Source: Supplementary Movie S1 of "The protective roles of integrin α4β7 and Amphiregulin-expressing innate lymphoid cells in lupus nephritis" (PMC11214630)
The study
The authors study group 2 innate lymphoid cells (ILC2s, a type of immune cell) in the mouse kidney, in health and in lupus nephritis, and ask how adhesion molecules such as integrin α4β7 affect their behaviour.

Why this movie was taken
It is one of four live recordings (Movies S1-4) of sorted kidney ILC2s on plates coated with a single ligand and then blocked with BSA. The ligands used were MAdCAM-1, VCAM-1, E-cadherin and fibronectin. The file does not say which one is shown here; MAdCAM-1 is listed first in the figure legend, but this is unsure. The donor mice had been injected with IL-33 to expand the ILC2s. Single panel, greyscale transmitted light, no fluorescent marker; 60x magnification, 37 °C, 5% CO2. Images were taken every 30 s. The printed clock runs from 00:00 to 00:21, which fits hours:minutes (about 21 min). No scale bar in the frames shown.

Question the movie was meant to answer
How do kidney ILC2s behave on the coated surface over time: do they stay in place or move, and how fast and how far?

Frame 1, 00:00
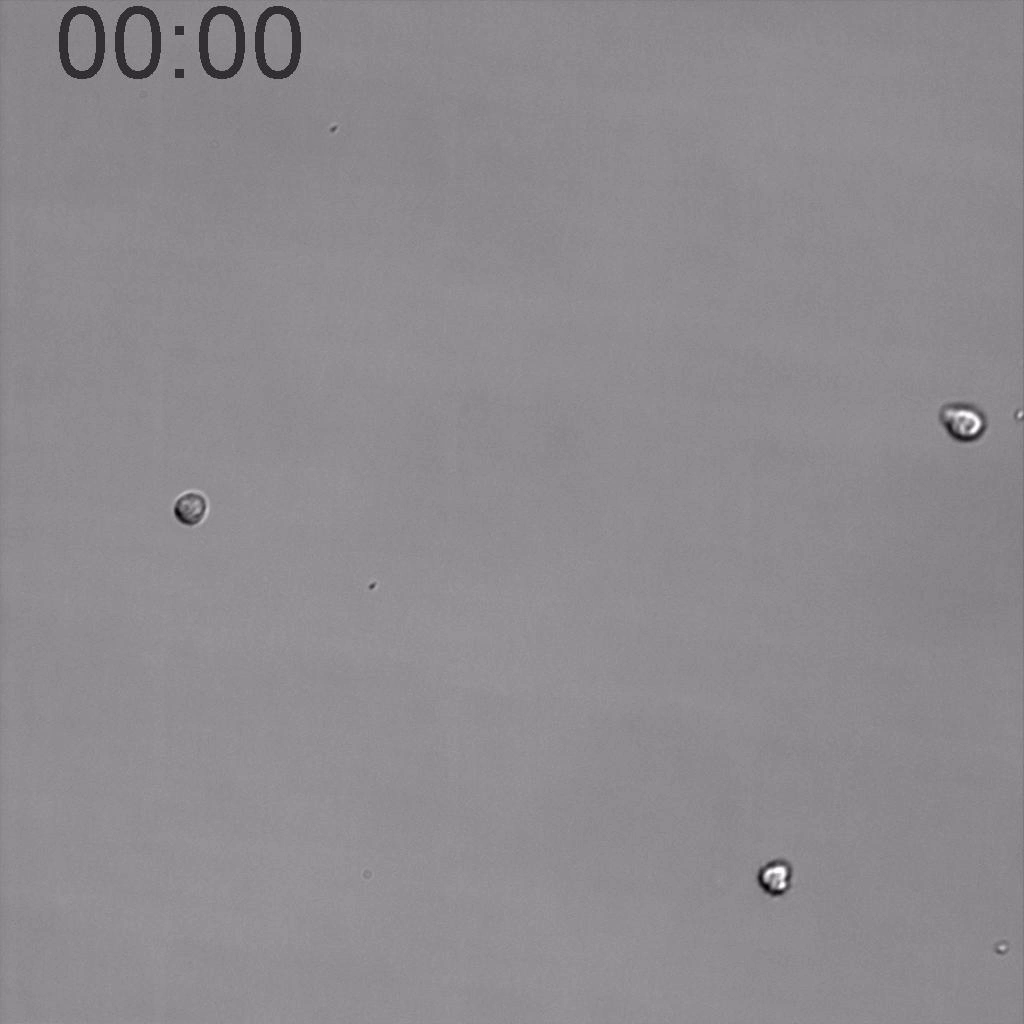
Group 2 innate lymphoid cells are small, mostly tissue-resident lymphocytes that answer IL-33 by dividing and releasing cytokines such as IL-5 and IL-13. How they stay in or move through the kidney depends partly on integrins, which link outside ligands to cortical actin through talin and kindlin. In lymphocytes generally, α4β7 binds MAdCAM-1 and, less strongly, VCAM-1 and fibronectin; α4β1 binds the latter two, and αEβ7 binds E-cadherin. Crawling needs actin-driven protrusion at the front, grip that can be released, and myosin II contraction at the rear, so a ligand may either anchor a cell or give it traction. Here the sorted cells meet one ligand on a BSA-blocked plate, without other tissue cues, and their displacement will show which outcome prevails.

At the start, three well-separated cells lie on the surface, none broadly spread. One is slightly elongated, with a blunt bulge on one side that could be an early protrusion or a trailing end, suggesting it is already polarised. A second is compact with an uneven outline, so its cortex is probably active. The third is round, smooth and lower in contrast, perhaps resting, poorly attached or dying, though focus could contribute. A single frame cannot show adhesion or movement.

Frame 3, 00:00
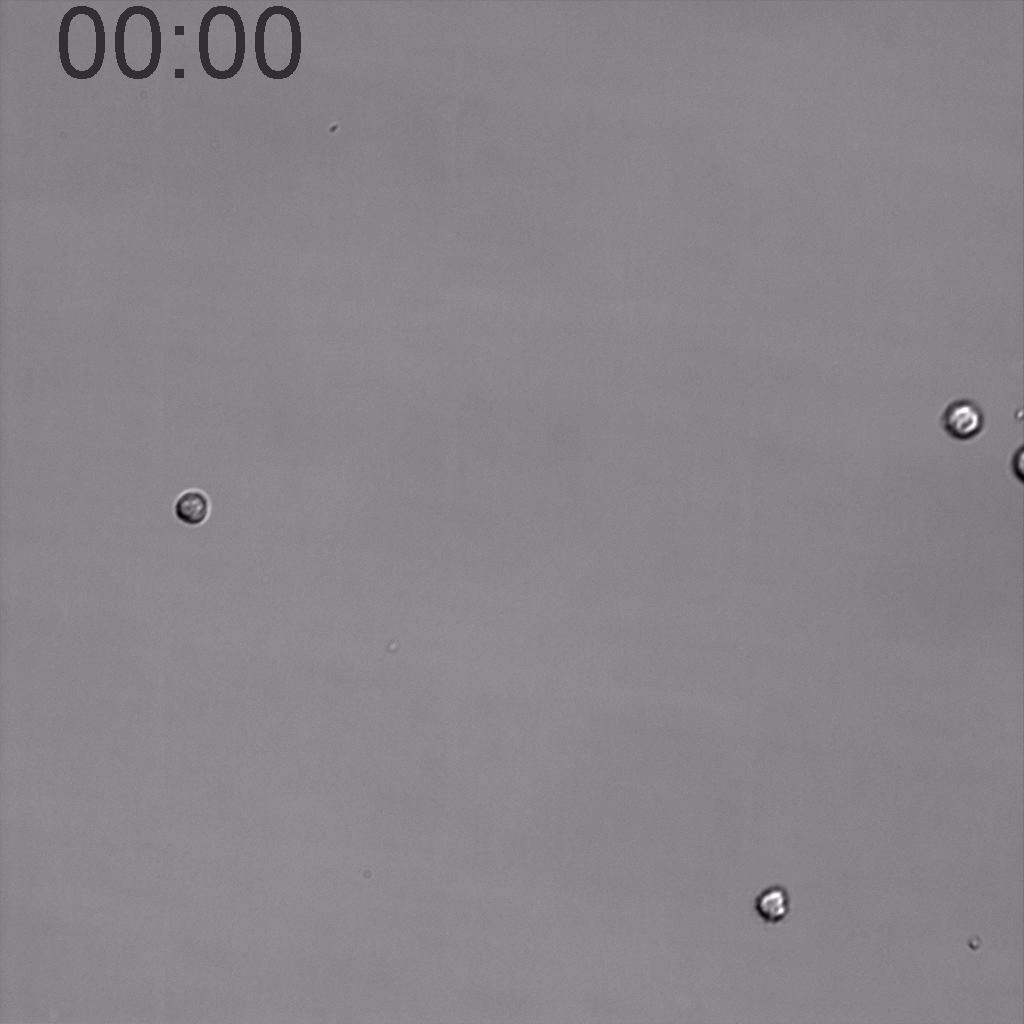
The ILC2s are already behaving differently within the first minute. The elongated cell draws in its blunt bulge and rounds up almost on the spot, probably as actomyosin tension in the cortex pulls back a short-lived protrusion. That weakens my earlier suggestion that it was polarised for travel: its front, if it was one, did not last.

The compact cell shifts by a little less than one cell diameter while keeping its uneven outline. It could be crawling in an amoeboid way, with brief grips on the ligand, but it shows no clear leading edge or tail. Passive sliding is also possible, because some loose particles moved too, in differing directions, while other specks stayed fixed, which argues against a stage shift. The smooth round cell barely moves, so it is either held or inactive. A fourth cell now enters at the margin near the rounded cell, by crawling or drifting. Sustained direction would be the better sign of active migration.

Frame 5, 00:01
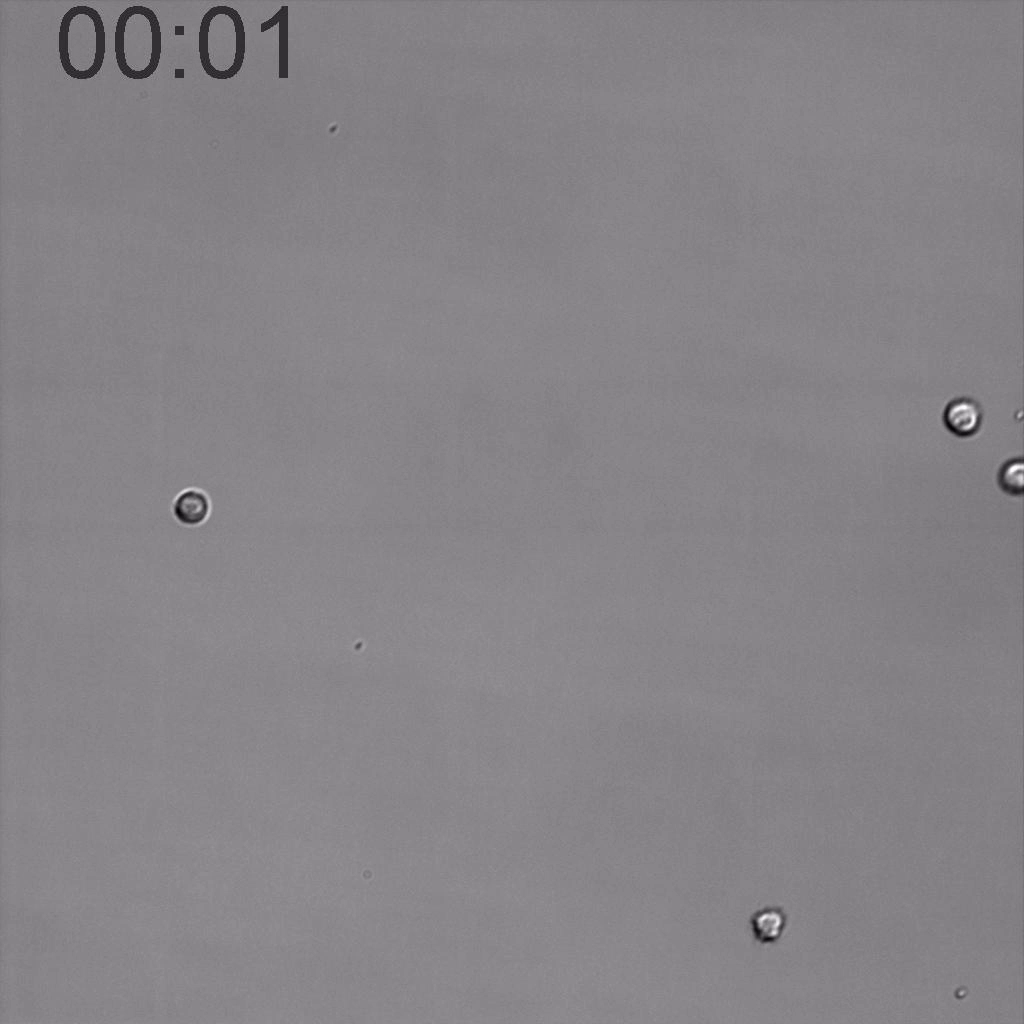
The ILC2s continue to split into cells that hold their place and cells that shift, but the shifting looks less clearly like crawling. The compact cell moves a little over half its diameter and its knobbly outline changes, so its cortex is probably remodelling, with small actin protrusions or blebs. Yet it forms no lasting front or tail, and the loose particle nearest it travels the same way, more than twice as far. Slow fluid movement could therefore be rolling or sliding a weakly held cell; active crawling remains possible.

The fourth cell moves further into view, also round and without a visible leading edge, so drift is again plausible. The rounded neighbour and the smooth cell barely move while loose particles travel, which suggests that both are held to the surface, though without spreading. Integrin binding to the ligand could do this, but nonspecific sticking would look the same.

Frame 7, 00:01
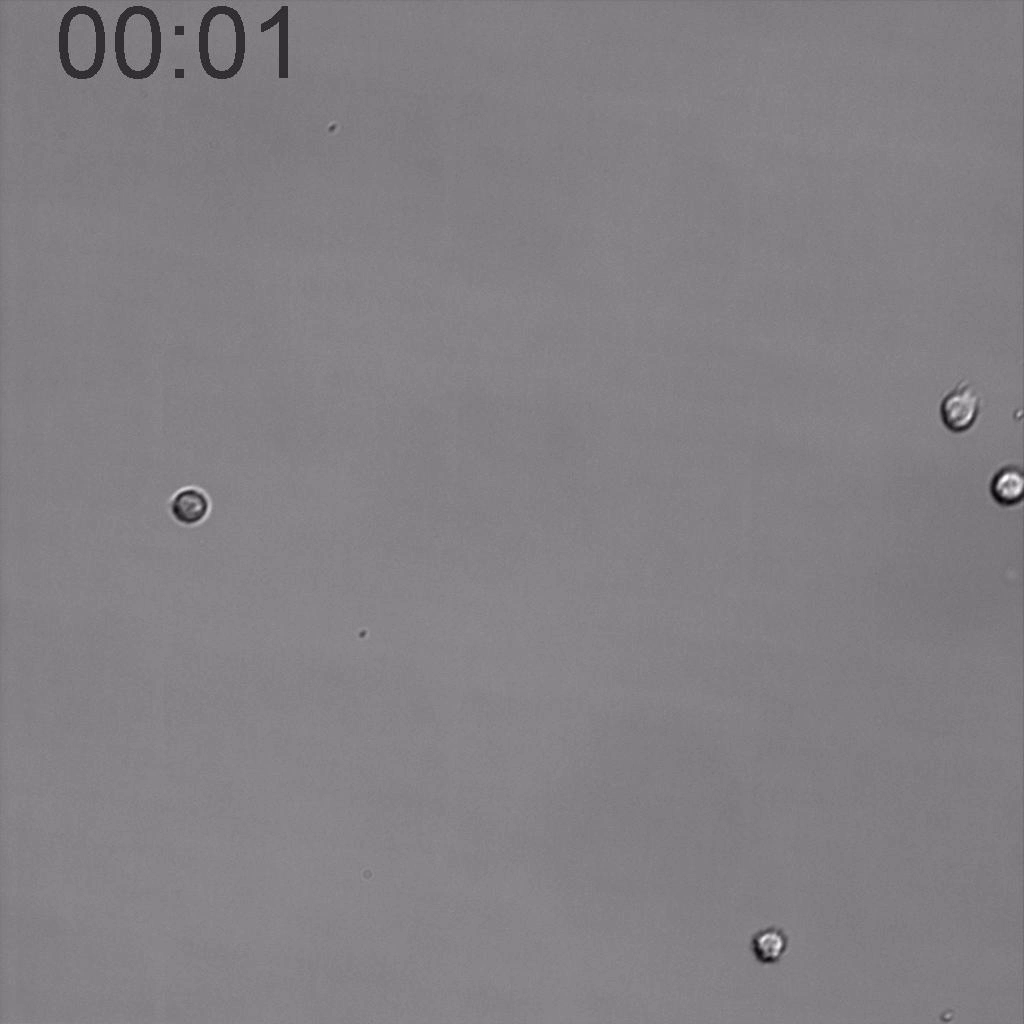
The rounded ILC2 beside the fourth cell becomes active again: it pushes out a thin, ragged protrusion on the side away from that neighbour, and its body shifts about a quarter of a diameter the same way. Its bright, round profile also dulls and lengthens, which suggests that it is flattening. Arp2/3-driven actin growth probably builds the protrusion, and integrin grip could turn it into traction. This is the clearest sign so far of active movement, although a ragged trailing edge is still possible. My earlier reading of this cell as simply held was too static; its rounding now looks like a pause between protrusions.

The compact cell again moves a little over half its diameter, but it looks rounder, and the nearby loose particle travels about as far in broadly the same direction, so passive drift still fits. The fourth cell shifts about a third of a diameter while staying round. The smooth cell barely moves or changes shape.

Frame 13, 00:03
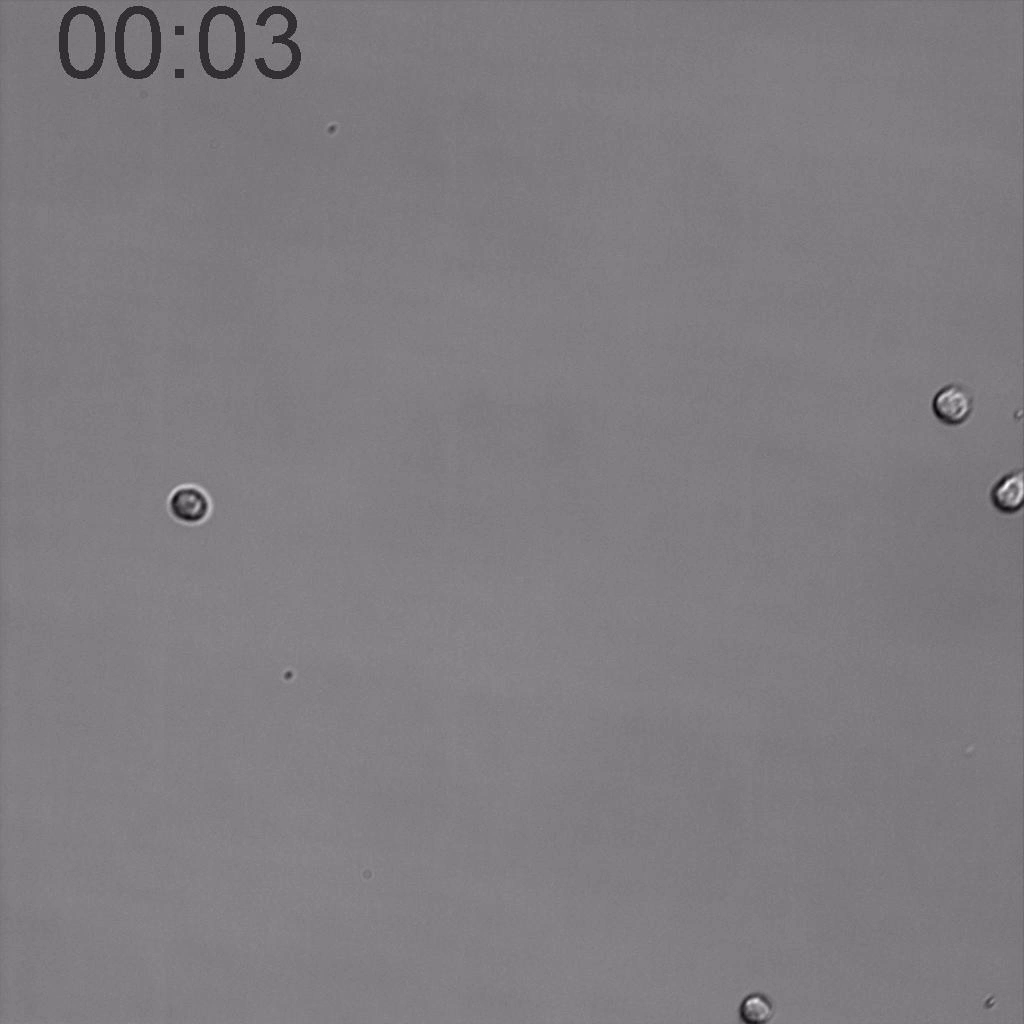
The two neighbouring ILC2s are remodelling their edges quickly but gaining little ground. The first swings its ragged protrusion to a different side, then withdraws it and rounds up, having moved only about a fifth of a diameter. The fourth cell pushes out ragged projections away from that neighbour, loses them within about 30 s, then lengthens toward the opposite side, with little net movement. My earlier drift reading of this cell undersold it: it is clearly active. Actin growth probably builds these projections and myosin-driven contraction withdraws them, before grip or polarity becomes stable enough for travel.

The compact cell does the reverse: it travels nearly two diameters along one course, speeding up as it becomes rounder and smoother. A faint loose particle in the same part of the field sweeps the same way over more than twice that distance, while the particle nearest the cell goes elsewhere, probably jostled by Brownian motion. The cell also shows no leading edge. Loosened adhesion with sliding in a slow flow therefore fits better than amoeboid crawling, although that particle slows while the cell speeds up. The smooth cell stays put.

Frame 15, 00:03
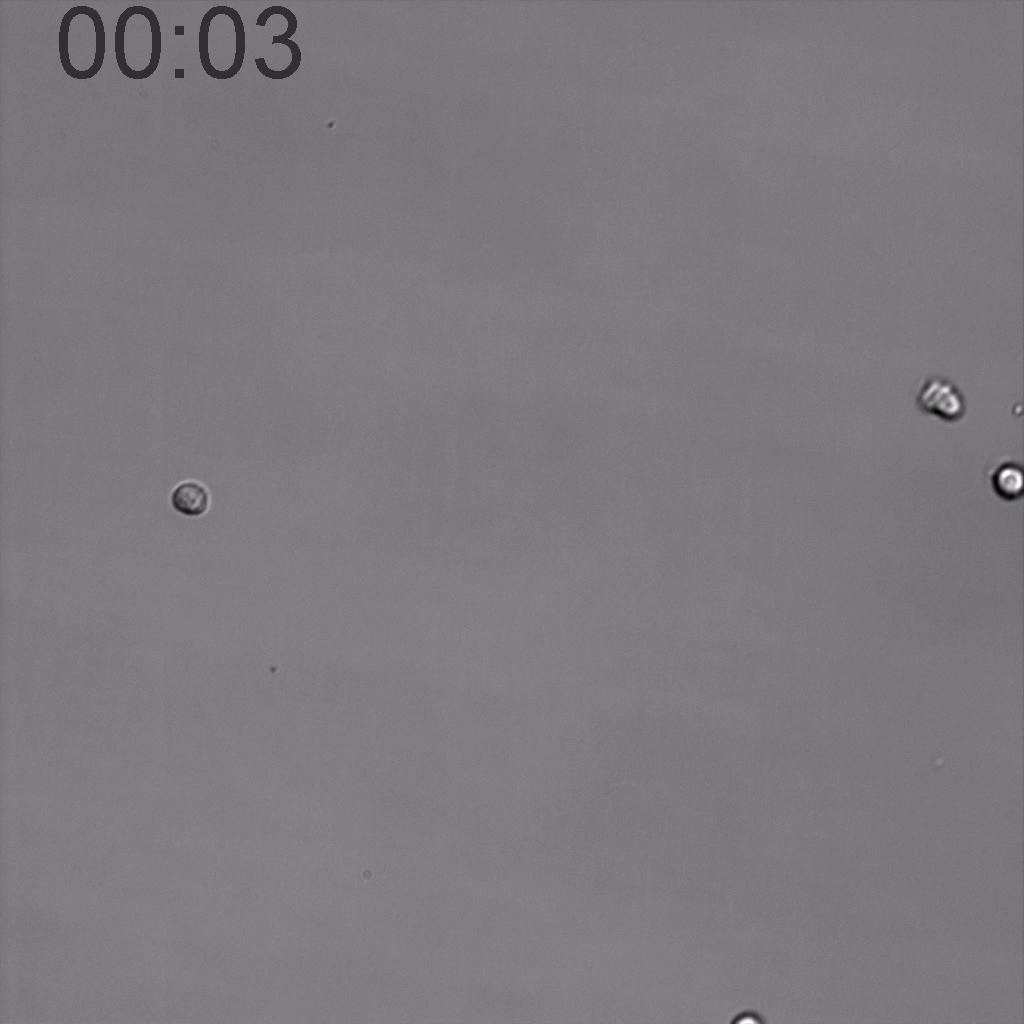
The two neighbouring ILC2s swap states: the first resumes probing as the fourth withdraws. The first turns from a round body into a lobed one, with ragged projections on the side away from its neighbour, and its centre moves about a quarter of a diameter that way. Actin growth, perhaps with blebbing, probably drives this. The protrusion is back on roughly the side it used at first, hinting at a favoured axis, though loose particles drift broadly that way too. The fourth cell pulls in its elongated end and becomes compact and round with little net travel, as myosin contraction would produce, although a slight focus change exaggerates its contrast.

The compact cell slides most of the way out of view, so its mode of movement stays unresolved. The smooth cell and the specks stuck to the plate shift together slightly in this one step, while a faint speck, probably on the optics, does not, so the stage itself moved briefly. After allowing for that shift, the smooth cell is stationary.

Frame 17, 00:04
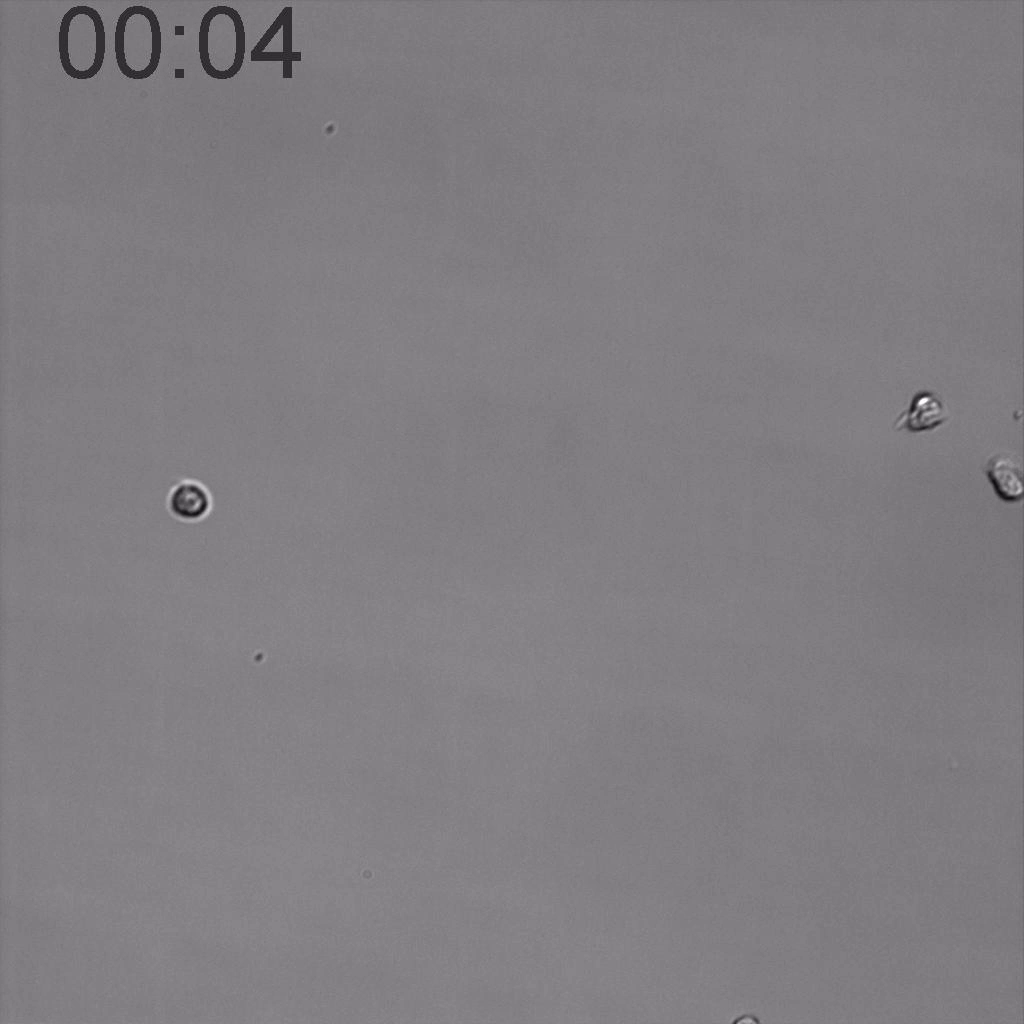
The first ILC2 now gains ground. It moves about half a diameter and sends out thin, spiky projections, the longest pointing the way it travels. That fits actin pushing the membrane forward while integrins, probably, give it enough grip to pull the body along. Loose particles move in different directions, so drift explains this step poorly. The projection has swung sideways from the lobed edge it had before, which weakens my suggestion of a favoured axis: the cell seems to reset its front rather than keep one.

The fourth cell turns from round to elongated, with a thin rim roughly facing its neighbour, so it is probing again. Focus has also changed, dulling its bright centre and sharpening the smooth cell's halo, so only its altered outline is good evidence of flattening. The smooth cell still holds its place. The visible sliver of the compact cell barely shifts, so its earlier slide has slowed sharply.

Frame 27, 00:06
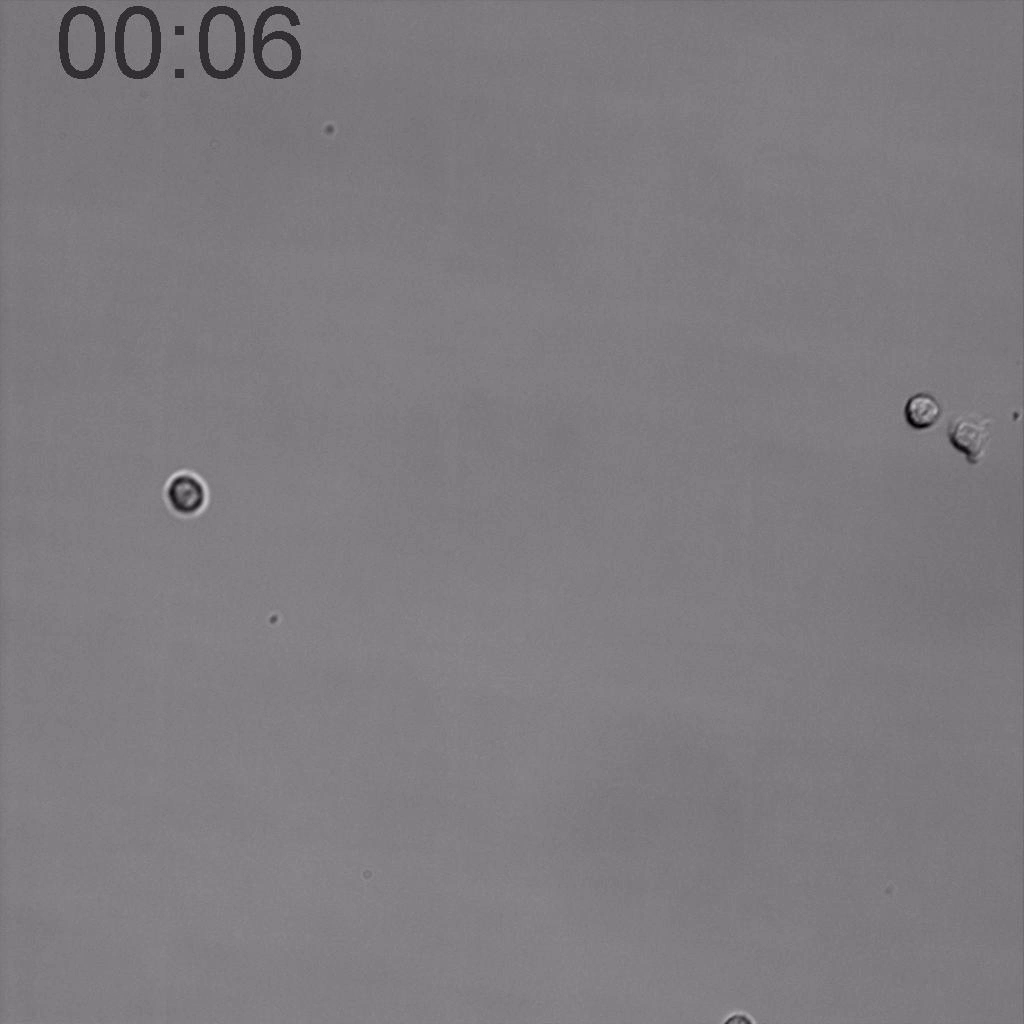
The fourth ILC2 has moved from probing to travelling: over about two and a half minutes it advances some one and a half cell diameters toward its neighbour, roughly halving the distance between their centres. It first spreads into a lobed shape, then lengthens along its path with a ragged edge facing the neighbour, and ends flattened, with thin projections and a knob mostly behind it, perhaps a retracting tail. This sequence fits actin-driven extension, traction and myosin-powered retrieval of the rear, making this the best case for crawling so far. Drift explains it poorly, because a loose particle in the same part of the field travels across and partly against its course. Attraction to the neighbour is possible, but one approach could be chance.

The first cell loses its spikes early, briefly raises a small bump toward the fourth, withdraws it and rounds up with almost no net movement. Its earlier gain did not become sustained migration. The smooth cell, so far featureless, throws out a broad, veil-like projection at 00:04 and has largely withdrawn it 30 s later, shifting only about a fifth of a diameter. It is therefore probably alive and able to drive actin at its edge, but gains no traction from it.

